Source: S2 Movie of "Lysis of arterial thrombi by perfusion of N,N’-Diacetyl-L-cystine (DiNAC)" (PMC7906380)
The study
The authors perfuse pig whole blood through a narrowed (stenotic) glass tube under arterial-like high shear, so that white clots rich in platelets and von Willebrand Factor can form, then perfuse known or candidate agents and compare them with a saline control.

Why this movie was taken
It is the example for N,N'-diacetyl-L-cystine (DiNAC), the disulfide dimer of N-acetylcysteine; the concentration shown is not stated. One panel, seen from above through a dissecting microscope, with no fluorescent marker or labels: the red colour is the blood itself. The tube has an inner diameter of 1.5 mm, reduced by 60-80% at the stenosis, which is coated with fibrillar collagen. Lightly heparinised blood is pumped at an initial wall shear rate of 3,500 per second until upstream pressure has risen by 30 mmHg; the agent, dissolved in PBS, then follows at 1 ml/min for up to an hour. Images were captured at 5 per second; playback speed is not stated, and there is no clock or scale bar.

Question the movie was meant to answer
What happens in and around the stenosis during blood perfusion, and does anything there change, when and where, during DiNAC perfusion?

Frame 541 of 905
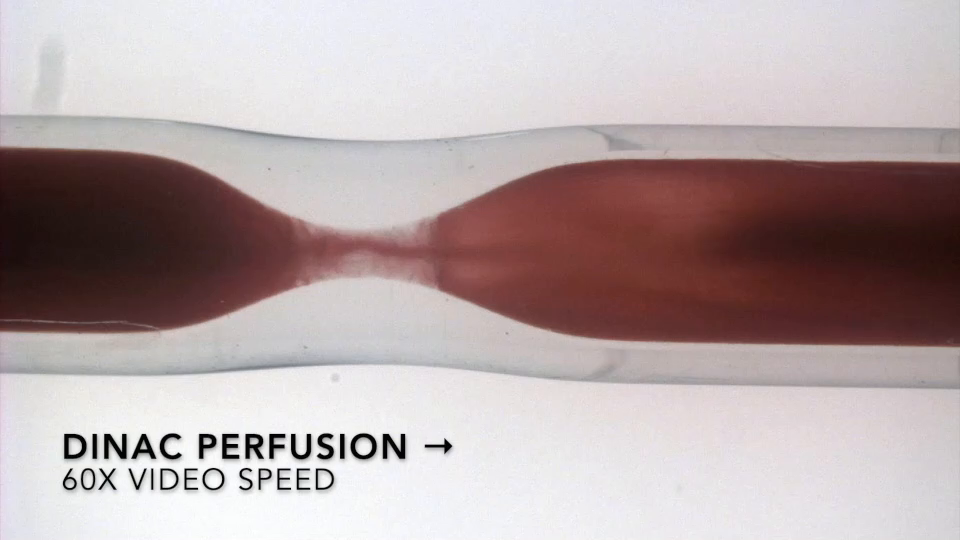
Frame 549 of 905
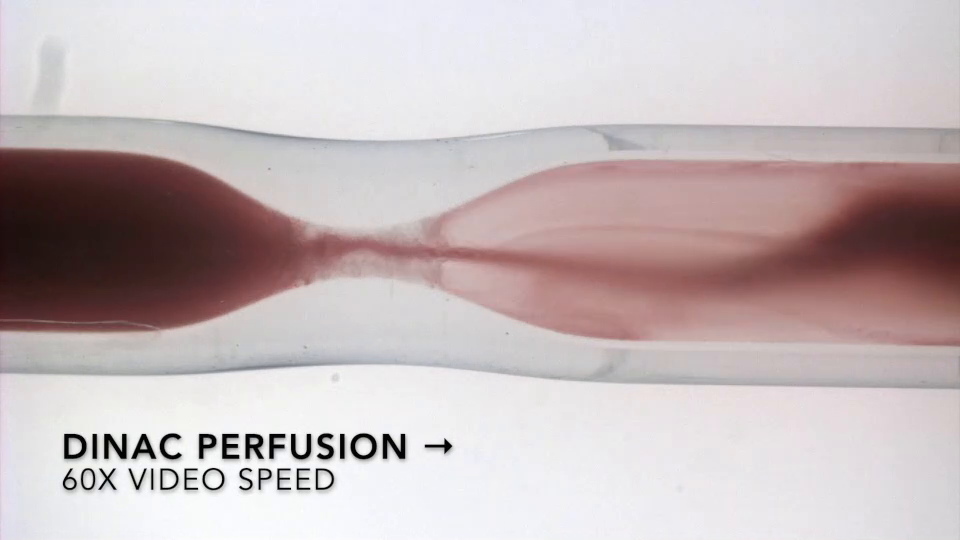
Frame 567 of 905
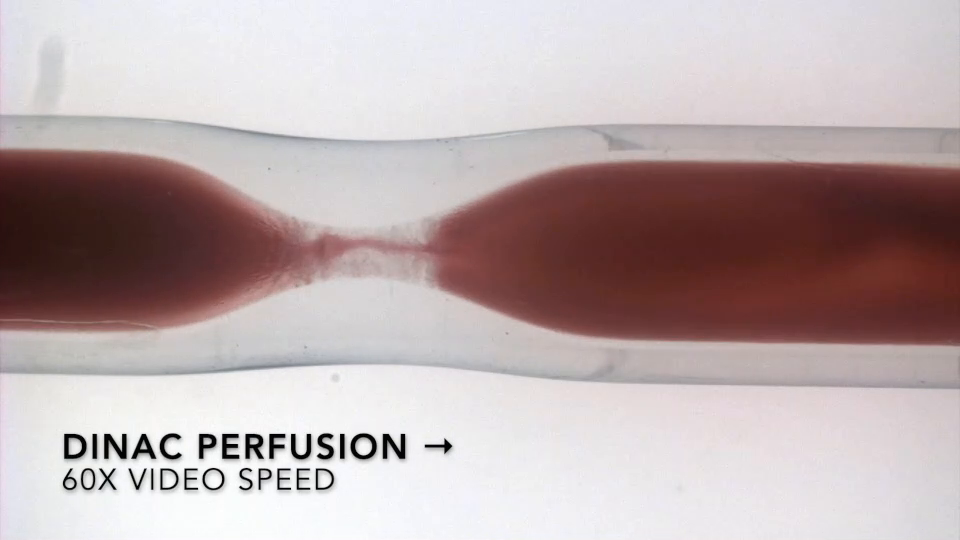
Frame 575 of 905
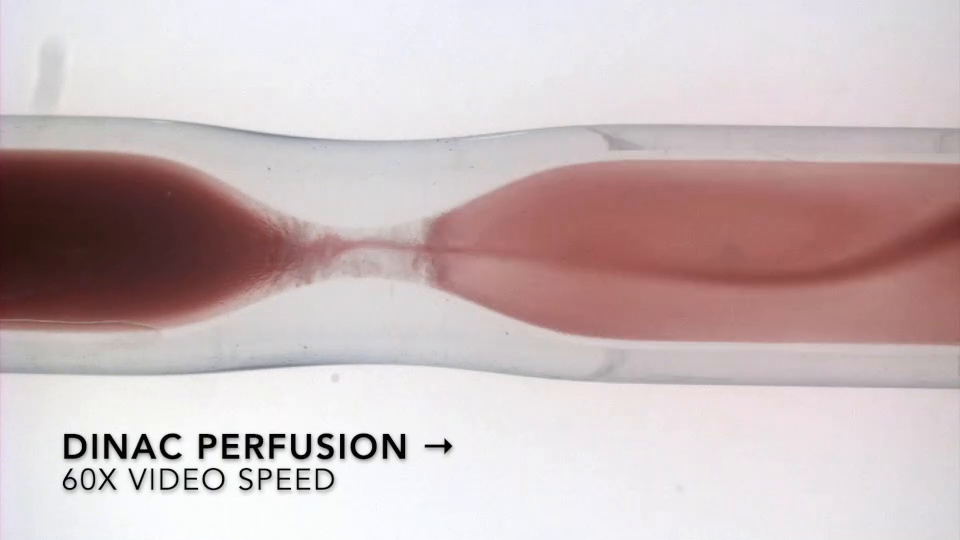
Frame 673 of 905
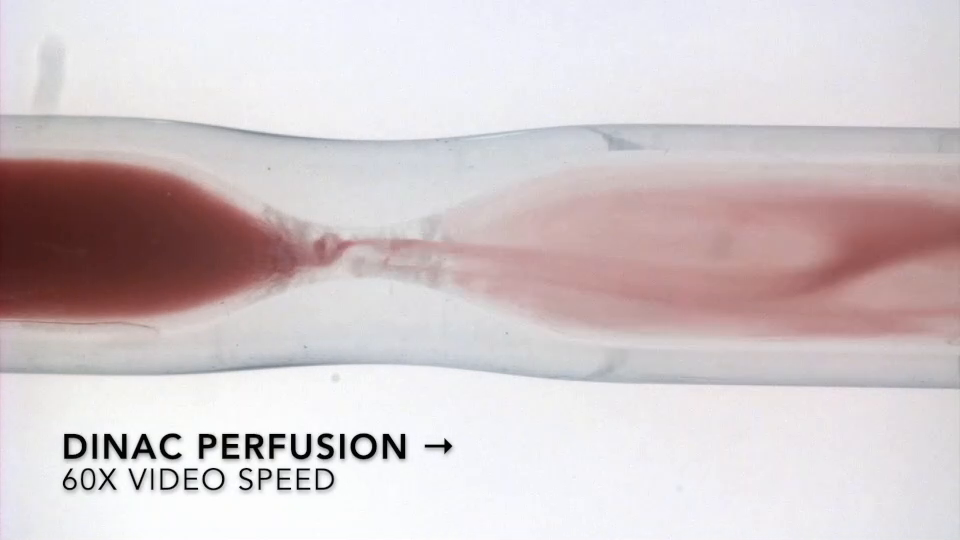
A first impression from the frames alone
The clot holds for minutes under DiNAC, then fails in steps until the throat is visibly clear. Seen: pale masses keep their bulk and outline from 541 to about 646. The throat is rearranged by 672-675, the main mass shifts between 698 and 724, and no bulk deposit is visible by 903. If playback is 30 frames/s at the captioned 60x, the hold lasts about four minutes and full clearing about twelve. Inference: a delay followed by abrupt mechanical failure suggests bonds weaken below a load threshold, rather than steady dissolution from the surface. Drag alone remains possible because clots also broke off in blood.

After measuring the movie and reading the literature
Drug-treated clot holds, then slides off in jumps
In the one DiNAC run that cleared, a platelet clot kept its position for about four to five minutes and then slid, broke and left in abrupt jumps; a second DiNAC run fragmented more gradually and never cleared, and four runs with other fluids kept their clots.

Not testable here: clot bond strength, pressure, agent concentration at the clot, and whether a second clearing run behaves alike. The claim is about one run.

In that run the clot does what the first reader said. After clear fluid reaches the throat at about frame 541, the pale masses stay put: two blocks tracked from 605 to 669 do not move along the tube, and the camera drifts at most 0.2 px. The first large break comes at 671-673, when frame-to-frame match falls from at least 0.88 to 0.32 and then recovers. The lower block creeps, jumps downstream at 723-725, and is lost at 779-791; the upper and upstream blocks roll and slide through at 811-885. By 897 no pale area is measured, though the authors' mask keeps two small patches. The hold is about 4.3 min by caption, or about 5 min by Fig 2A.

Several measurements soften this. Texture match declines slowly during the hold, a small lip changes early, creep accompanies the jumps, and a 10-frame compression rhythm blurs exact onsets. The second DiNAC movie fragments early and gradually and keeps wall clot to 30 min, so hold, jumps and clearing are seen together in 1 of 2. The paper's mean area at 5 min is already about 0.7, against a general five-minute hold.

The throat clot remained in 4 of 4 non-DiNAC movies (PBS, NAC, tPA, abciximab). Texture in NAC nonetheless drifts strongly as the clot darkens, so that comparison rests on sight as well as numbers.

The best account is weakening by DiNAC followed by mechanical failure of blocks under flow. A load threshold is only inferred. Part of the wait may be agent arrival, because throat blood fell from all to 45% by 597 and about 34% by 645.

The source paper already describes large pieces breaking off, fissures, tethers, drag and bond numbers; it does not state the hold or time the steps. What is left is modest: the timing, and a near-wall strip that empties to background as the lower block moves. This suggests sliding near the wall, while the authors place the initial fracture away from it. Projection and a possible thin adherent layer leave that open.

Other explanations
1) Drag alone, no drug effect: about 7%. 4 of 4 non-DiNAC clots stayed, and in the paper PBS (n=10) lost 9% in 60 min. One run cannot exclude it for a given step.
2) Washout or mixing supplies a substantial part of the delay: about 40%; compatible with the best explanation. Throat red fraction fell from 1.0 to 0.45 by 597 and about 0.34 by 645; 2.5-2.8 min of hold remain after 597. The upstream segment stays red to the end. Agent concentration at the clot is unmeasured.
3) Steady surface dissolution as main mode: about 10%. Blocks leave whole, but the slow texture decline in the hold allows some hidden thinning.
4) Pressure or flow pulses trigger individual steps: about 30%. No pressure trace. Reddening accompanies 673 and 719-735; a similar refilling at 559-571 came with only a minor lip change, which counts against it as sufficient.
5) Camera shift, splice or compression makes the jumps: under 3% for their existence (drift at most 0.2 px; 673 and 725 are off the 10-frame rhythm). Compression does affect timing near 651 and 671.

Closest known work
PMC7906380 (source, opened) is the nearest: it already gives fragmentation, tethers and a mechanical account. Left as new: the timing of hold and steps in one run, and the clearing of the near-wall strip.
PMC9785393 (opened, returned passages only): a VWF-blocking aptamer recanalises a microfluidic arterial thrombus model, scored by surface area; same idea of weakening VWF-held clot under flow, different agent; no delay or step description in the passages seen, full text not read.
PMC6863762 and PMC12520524 (search openings only, not opened): leads on tethered VWF nets and on fatigue rupture of fibrin; not used as tests.

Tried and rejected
Pale-area fraction as clot mass: rejected, blood hides clot and the fraction rises with washout. Fixed-window correlation in PBS: unreliable because the view moves; repeated with best-shift matching, which gave 0.65-0.81 through 50 min. NAC match falls to 0.43 by 30 min and 0.2 at 50 min even after shift correction; this goes against using texture match alone as proof of holding. The NAC sheet shows the throat clot still there, darkening, with a moved view between 721 and 781 and some downstream debris lost. Abciximab match of 0.80-0.96 is inflated by a fixed dark mark over the throat. Red bursts as markers of failure: rejected. First correlation script ran out of memory.

